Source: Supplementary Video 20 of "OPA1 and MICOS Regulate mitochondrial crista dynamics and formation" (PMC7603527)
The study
The authors combine live super-resolution imaging with electron microscopy to study the shape and behaviour of cristae, the internal membrane compartments of mitochondria, in cultured cells, including cells lacking proteins that organise or fuse the inner membrane.

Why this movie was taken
It is part of the live imaging of mitochondria lacking Mic10, a subunit of the MICOS complex at the inner membrane. The cells are living COS-7 (monkey kidney) Mic10-knockout cells. The single grey channel is MitoTracker Green (250 nM, 15 min), which stains mitochondria independently of membrane potential; in this study it is used to show the inner boundary membrane and cristae. Imaging is Hessian-SIM, a structured illumination method; each frame took 100 ms. There is one panel. The printed clock runs from 0.1 to 10.0, which fits seconds, over 100 frames. Scale bar 1 µm. The red and yellow arrowheads were added by the authors; the video legend does not explain them.

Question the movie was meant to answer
How do mitochondria without Mic10, and the membranes inside them, behave over about ten seconds, and do neighbouring mitochondria interact?

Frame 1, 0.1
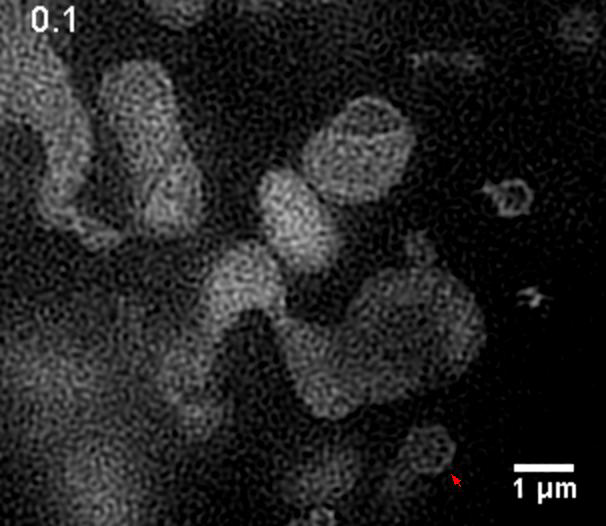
These mitochondria lack Mic10, and the movie asks how their membranes hold up and whether neighbours interact over ten seconds. A mitochondrion has a smooth outer membrane and an inner membrane that lies beneath it as the inner boundary membrane and folds inward as cristae. In other work, Mic10 oligomers bend the membrane at crista junctions, the narrow necks joining the two domains. Human cells without it lose over 70% of these junctions, and most cristae become single large sheets parallel to the boundary membrane, held by a few tubular necks (PMC7361284). Outer and inner membrane fusion are normally driven by mitofusins and OPA1, which this knockout does not remove directly.

Most mitochondria here are short, thick bodies rather than the tubules about half a micrometre wide seen in other COS-7 cells. Loss of Mic10 could contribute, but so could light damage: MitoTracker dyes under this kind of imaging can make mitochondria swell and round up (PMC8161535). One rounded organelle spans nearly 2 µm, and a membrane crosses it like a septum, cutting off a dimmer, stain-poor compartment. An elongated, waisted mitochondrion is crossed by an oblique dark seam with a brighter part beyond it, so it may be two organelles pressed together. An oval and a bent mitochondrion lie almost end to end, but contact alone does not show fusion. The largest body has a weakly stained centre, perhaps a swollen matrix or a curled mitochondrion. Smaller ring-like bodies, one about 0.7 µm wide at the red arrowhead, are probably mitochondrial fragments or vesicles. Regular cristae are not resolved; the fine mesh also fills the background, so it is largely reconstruction noise.

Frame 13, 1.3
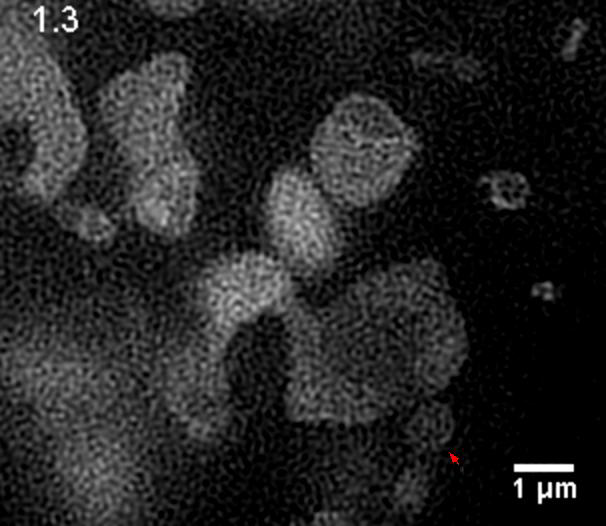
The largest mitochondrion briefly bridges to the lower end of its bent neighbour, then lets go. Its lower corner draws out between 0.3 and 0.5, and a thin stained strand encloses the unstained cytoplasm between the two bodies. The strand persists to about 0.9, is broken by 1.1, and by 1.3 the corner is blunt again. This resembles a transient contact rather than stable fusion, and the bent mitochondrion's upper part stays much brighter than the large body. Over a micrometre of strand appears within about 0.2 s, faster than the 0.3–0.9 µm/s at which motors carry mitochondria (PMC10011603), so a soft, swollen membrane may be deforming, or a strand may be swinging through the focal plane.

The small ring-like body at the arrowhead moves about 0.4 µm toward the large mitochondrion and now lies against its edge, with no opening between them visible. In the rounded mitochondrion, the septum changes slope and its bright stretch shifts from frame to frame, but it still closes off the stain-poor compartment at 1.2–1.3, so this is a lasting partition that bends or rocks as the organelle turns.

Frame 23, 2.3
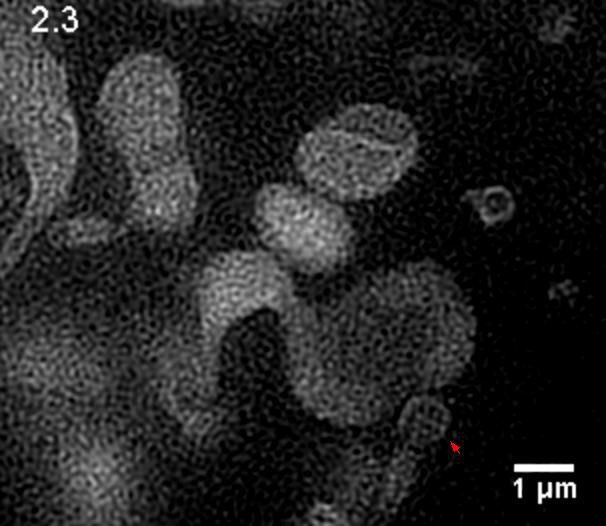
The septum in the rounded mitochondrion holds while the organelle around it deforms. Between about 2.0 and 2.3 the organelle flattens into an oval, yet the membrane still crosses it nearly wall to wall and the region beyond it stays dimmer. A large inner-membrane sheet, as expected without Mic10, fits this view, but a boundary left by incomplete inner fusion could look the same. The oval neighbour pivots against it, each keeping its own outline and brightness, so they touch without visible mixing.

The ring-like body at the arrowhead stays docked on the large mitochondrion with its rim intact, suggesting tethering or crowding rather than completed fusion. Elsewhere, a mitochondrion curved around unstained cytoplasm shows a thin tail, and a small body beside it lengthens toward the waisted mitochondrion, perhaps pulled by motors or coming into focus. The waisted mitochondrion keeps a dark seam between a longer part and a brighter end. It could be one organelle with a constriction or partition, or two lying end to end, and neither end moves away.

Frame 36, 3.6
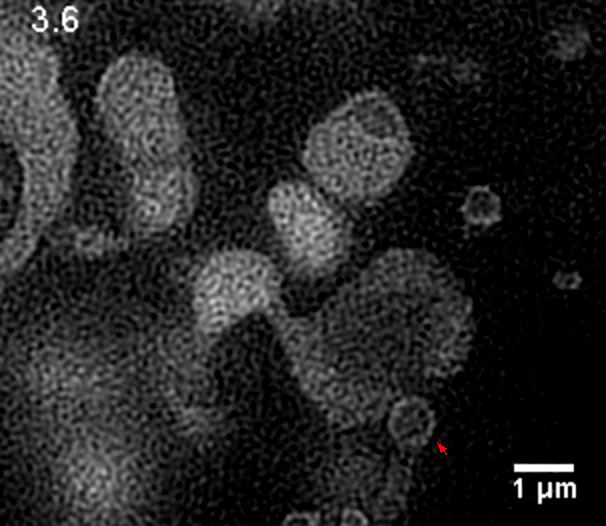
The bent mitochondrion and the largest one stay joined where the bent one's shoulder meets the large body, but this junction narrows to a neck about a third of a micrometre wide by 3.6. The bright cap does not spread into its dimmer partner. Their contents may therefore still be separate, though swelling that dilutes the stain, or slow mixing of dye-bound proteins, could keep the difference. The neck has not divided, and tension between the two bodies may be stretching it.

The large mitochondrion remains highly deformable: at 3.2 a lobe reaches toward the rounded mitochondrion, and by 3.4 it has drawn back without a lasting connection. The oval mitochondrion turns away from the bent one, opening a gap, so that contact was reversible. In the waisted mitochondrion the seam is deepest at about 2.9–3.3, when stain there drops by a third, as if its two parts were pulling apart or turning edge-on; they stay in contact.

In the rounded mitochondrion, the stain-poor compartment shrinks in this plane to a small pocket near the outer end. The septum has probably shifted or tilted, as no loss of the partition is shown. The arrowhead's ring-like body stays docked, its rim rounder and still closed.

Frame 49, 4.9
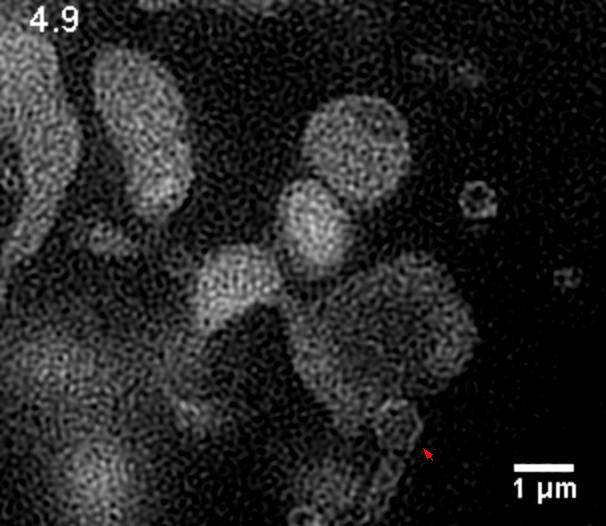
The waisted mitochondrion loses the boundary between its two parts. A dark seam still separates a rounded, brighter end from the longer part at 4.0–4.4, weakens at about 4.6, and by 4.9 the outline is one smooth taper with little dip in stain. This could be two touching mitochondria fusing, or one partition opening, but a seam that turns out of view would look the same, and the end remains somewhat brighter. It is not fission: neither part leaves.

The rounded mitochondrion keeps its partition as it rounds up. Its curved inner membrane closes off a stain-poor pocket from 4.0 through 4.6, and the pocket stays visible at 4.7–4.9 although its bounding line is harder to follow, probably because the sheet is tilted. The oval mitochondrion swivels on this neighbour, turning broadside by 4.0 and back by 4.9, while a dark seam and unequal stain persist between them. They probably adhere or are crowded together without mixing.

The bright cap still abuts the large mitochondrion without visible mixing, but their neck is too faint to prove continuity. The arrowhead's ring stays docked; its rim is at its sharpest so far at 4.2–4.5, then slightly dimmer and more angular, with a less distinct contact side at 4.7–4.9. Axial movement, pressing or overlap could explain this.

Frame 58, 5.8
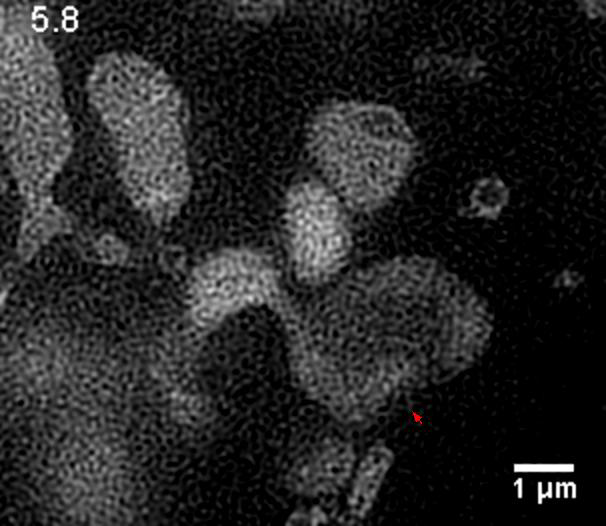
The small ring-like body at the arrowhead disappears against the large mitochondrion. Its rim is still traceable at 4.9, blurs where the two touch at 5.0–5.2, and is gone by 5.3, leaving one continuous edge with a stained patch just inside. That lower edge becomes about a fifth brighter as the ring vanishes and stays so through 5.8, so the body's stain is probably still localised there. A body sliding above or below its neighbour predicts exactly this. Membrane fusion could also erase the rim, but freely mixing contents should spread away, and outer and inner fusion cannot be separated here. The neighbouring rod-like body remains separate, with a stained rim around a paler interior.

In the rounded mitochondrion, the septum's line sharpens again by 5.1 and bounds a stain-poor pocket through 5.8. The seam of the waisted mitochondrion does not reappear, so its parts now look like one tapered body; fusion and rotation still both fit. The bright cap joins the large mitochondrion by a clearer stained arm, yet their brightness stays unequal, so free content mixing remains unproven.

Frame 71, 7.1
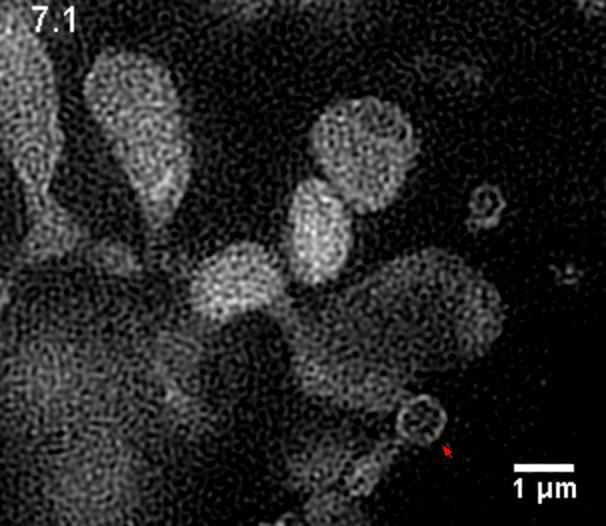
The small ring-like body comes back into view beside the large mitochondrion: its rim is absent at 6.2, the edge bulges at 6.3–6.4, and a ring stands there by 6.5 and is sharp and closed by 6.6–6.7. It has the same diameter as before, about 0.75 µm, its rim is in better focus than at any earlier time, and the large body's edge loses its extra stain as the ring leaves. All three fit one intact body that slid above or below its neighbour and moved into the focal plane. Brief fusion followed by separation, or budding of a new vesicle, remains possible, but no neck of membrane is seen. A narrow gap separates the two at 6.7, and they touch again by 7.1, so contact is repeated and reversible. The rod-like neighbour also tilts and reaches the ring's other side, without visible merging.

In the rounded mitochondrion, the septum seals a lens-shaped pocket under a flattened end from 6.2 to 6.7, then curves into a smaller pocket as the organelle rounds up, probably by rotation or bending of the sheet. The bright cap becomes more compact and its arm fades, still without equalising stain with the large mitochondrion.

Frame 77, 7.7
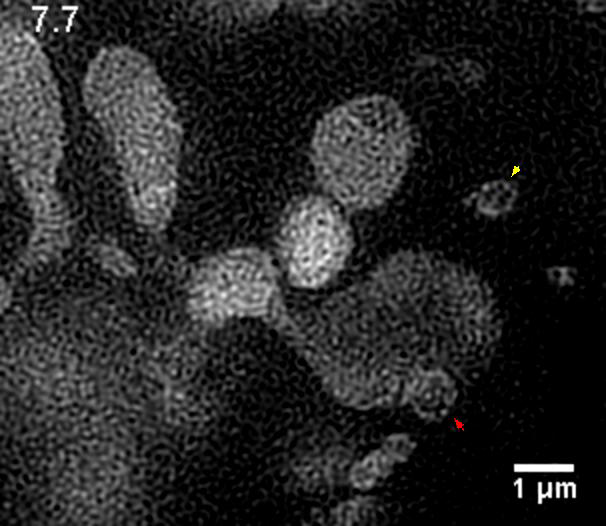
The ring-like body at the red arrowhead repeats its approach to the large mitochondrion, and again the pair separates optically rather than becoming one. Its round rim lengthens against the edge at 7.2 and blurs into a stained corner at 7.3–7.4. Part of the rim returns at 7.5, and by 7.7 a nearly complete ring sits across the edge. A rim that survives a second disappearance favours the small body sliding over or under its soft neighbour, or pressing into it. Brief outer-membrane fusion with separate inner membranes could also preserve a ring, and this stain cannot exclude it.

The rod-like neighbour lets go of the ring and looks beaded by 7.7, without dividing. The yellow arrowhead, present from 7.3, now marks another ring-like body, about 0.6 µm wide, that has drifted in the cytoplasm since the start. It already carried a short side projection in the first frames, and the projection is clear again at 7.5–7.6, so it may be an attached membrane tubule or tiny vesicle rather than a new bud. In the rounded mitochondrion, the septum still bounds its pocket through 7.6 and is fainter at 7.7, probably by tilting.

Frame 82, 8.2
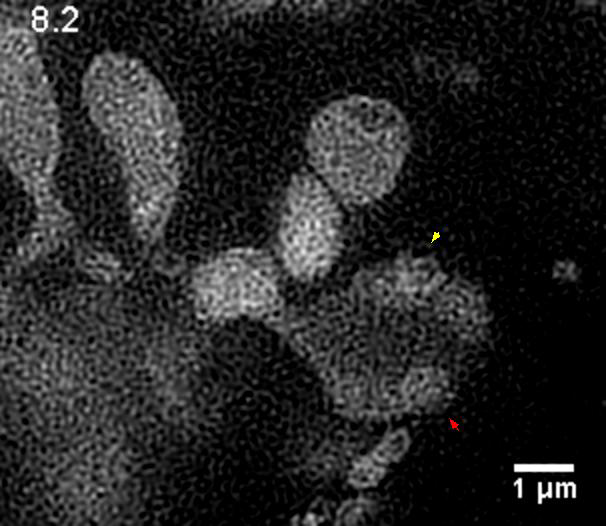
The ring-like body at the yellow arrowhead makes the fastest move so far, reaching the large mitochondrion in a sudden jump. It lingers in the cytoplasm until 8.0, then travels about 2.3 µm in 0.2 s, in two steps of about 1.2 µm, and stops at the large body's edge. Roughly 11 µm/s is more than ten times the 0.3–0.9 µm/s at which motors carry mitochondria (PMC10011603), so recoil of a stretched tether or release of stored cytoskeletal tension is a plausible guess. At 8.2 its rim is lost in a broad, brighter patch on the large mitochondrion's edge. The patch is about as bright as the free ring's stain added to the edge's own, so the stain has arrived without spreading. This shows arrival, not fusion: overlap predicts the same sum, and early fusion before mixing could give it too.

The ring at the red arrowhead again sinks into the edge, its rim readable at 7.8 and only a stained patch by 8.2. Having returned twice, it may be overlapping again. The rod-like neighbour regains a smooth rim, so its beading was not fission.

In the rounded mitochondrion a small enclosed pocket is faint at 7.9 and clear again at 8.0–8.2, so the partition persists. The oval mitochondrion tapers against it, with a dark seam between them arguing against mixing.

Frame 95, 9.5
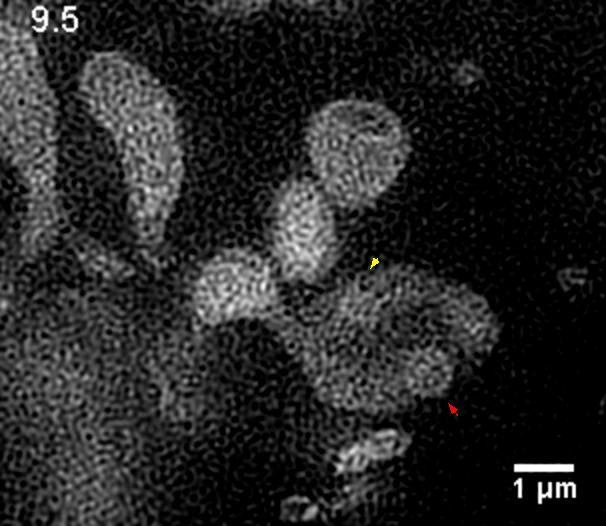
The small body at the yellow arrowhead keeps moving after reaching the large mitochondrion. Its bright patch slides along the edge from 8.2 to 8.6, lies about 1 µm deeper toward the bright cap by 8.9–9.1, then drifts partway back by 9.5. Freely spreading contents would not be expected to travel and return as a patch, so a discrete body above, below or pressed into its neighbour seems likelier than complete mixing. Its blurred rim and lower contrast by 9.5 could mean partial fusion or defocus.

The large mitochondrion itself brightens by about a quarter between 8.0 and 9.5 even away from both patches, while the bright cap gains only a few percent. Some stain could be spreading from the small bodies, but the gain exceeds what the yellow-marked body carried, so the large mitochondrion has probably also moved into focus or thickened.

The ring at the red arrowhead smears into a long stained patch at 8.4–8.6, but a nearly closed rim returns by 9.1, now within the large mitochondrion's profile, and persists to 9.5. Its boundary therefore survives a third fading, favouring overlap or indentation, though outer-membrane fusion with a separate inner compartment fits too.

The rod-like neighbour pivots away without dividing, and the rounded mitochondrion keeps its partition, clearest at 8.4.

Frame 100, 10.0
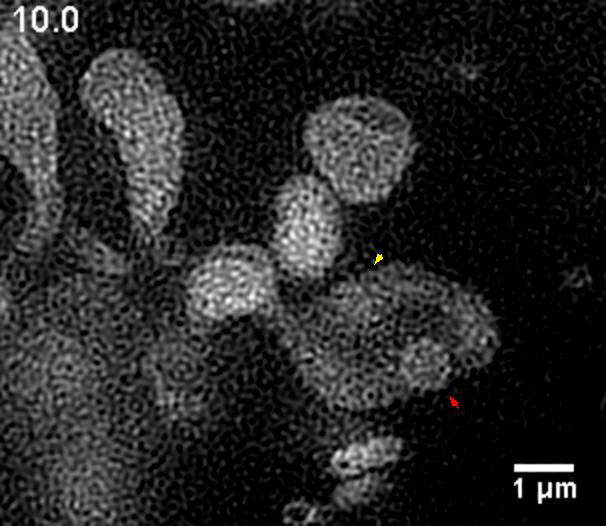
The two small bodies end the movie differently. The ring at the red arrowhead stays within the large mitochondrion's profile as a separate compartment, its round rim readable at 9.7 and 9.9 and still present at 10.0. Holding its place there for about a second suggests stable overlap, indentation or engulfment, or outer-membrane fusion with the inner membranes still apart, rather than complete merging. The body at the yellow arrowhead loses its edges and looks like a diffuse zone by 10.0, yet that zone remains about half again as bright as the mitochondrion around it. Its stain has therefore not fully spread; slow or partial fusion and a defocused intact body both fit, so its fate stays open.

The bright cap remains joined by a thin stained arm and is still more than twice as bright as its partner. In the rounded mitochondrion, the septum bounds a stain-poor pocket through 10.0. The formerly waisted mitochondrion ends as a single tapered body with no seam. Over ten seconds, these Mic10-lacking mitochondria deform, touch and release readily, one keeps a long-lived internal partition and one loses a seam, while complete fusion is never proven.

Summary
In other work, Mic10 shapes the crista junctions linking the inner boundary membrane to cristae. Here, mitochondria lacking it are short, thick, soft bodies without resolved regular cristae. One rounded mitochondrion contains a membrane sheet enclosing a stain-poor pocket from 0.1 to 10.0; its line weakens at times (4.7–4.9, 7.7–7.9), probably by tilting. A waisted mitochondrion shows a dark seam between two parts until about 4.5, which is gone by 5.0 and does not return. The large, weakly stained mitochondrion bridges briefly to its bent neighbour (0.3–0.9), and extends and withdraws a lobe (3.2–3.4). The neighbour's bright cap stays brighter throughout, about threefold at first and more than twofold at the end, as the large body brightens after 8.0.

A small ring-like body (red arrowhead) docks on the large mitochondrion by 1.3, loses its visible rim around 5.3, and reappears at 6.5–6.7 with the same diameter and a sharper rim. After further fading, it lies within the larger profile from 9.1 to 10.0. A second ring (yellow arrowhead) jumps there at 8.0–8.2, shifts as a patch, and is blurred but still brighter than its surroundings at 10.0. Crowding, tethers and cytoskeletal forces probably drive these contacts; the movie does not identify the molecules.

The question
The movie answers partly. Mitochondria without Mic10 deform, pivot, touch and release within seconds, and small bodies repeatedly meet the large mitochondrion, so neighbours clearly come into apparent contact (1.3, 3.6, 7.1, 8.2). Fusion remains unproven. The red-marked ring's disappearance at 5.3–6.4 looks like overlap, because its stain stays on the edge and leaves with it. The yellow-marked body adds its stain to the edge without spreading at first. The lost seam (4.5–5.0) could be fusion or rotation. Inside, one partition persists throughout, but noise and the optical section hide ordinary crista dynamics.

None of this can be assigned to Mic10 loss from this movie alone. In the same study's live movies, wild-type HeLa mitochondria show regular cross-cristae, and Mic10-knockout HeLa mitochondria remain thin tubules, so the thick, rounded shape here is not a general result of the knockout. Light damage is a serious alternative: under Hessian-SIM, MitoTracker dyes can make mitochondria swell, round up and lose cristae (PMC8161535). One stain in one plane cannot separate outer-membrane fusion, inner-membrane fusion and overlap.

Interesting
First, the rounded mitochondrion keeps a stain-poor pocket behind its septum. This could be a large crista sheet, or a boundary left when outer membranes fused without inner ones. I am confident of the partition, unsure of its origin. Correlative electron tomography and photoactivated matrix GFP would show whether it is sealed; the same matrix test on a seamed mitochondrion would show whether losing the seam joins two compartments.

Second, the red-marked ring keeps a rim inside the larger profile from 9.1 to 10.0. It could be an indenting or engulfed vesicle, an unfused inner compartment, or an overlapping body; confidence in any one is low. The study's electron microscopy shows closed, spherical cristae inside Mic10-knockout HeLa mitochondria, so an enclosed compartment is possible, but this movie does not show one forming. Fast volumetric imaging with separate outer-membrane and matrix labels, with and without mitofusins or OPA1, would discriminate.

Third, the yellow-marked body travels about 2.3 µm in 0.2 s, over ten times motor speed, possibly by tether recoil or cytoskeletal release. The displacement is fairly clear if it is one body; the mechanism is a guess. Faster imaging with labelled microtubules, actin and endoplasmic reticulum, plus nocodazole or latrunculin, would test it.

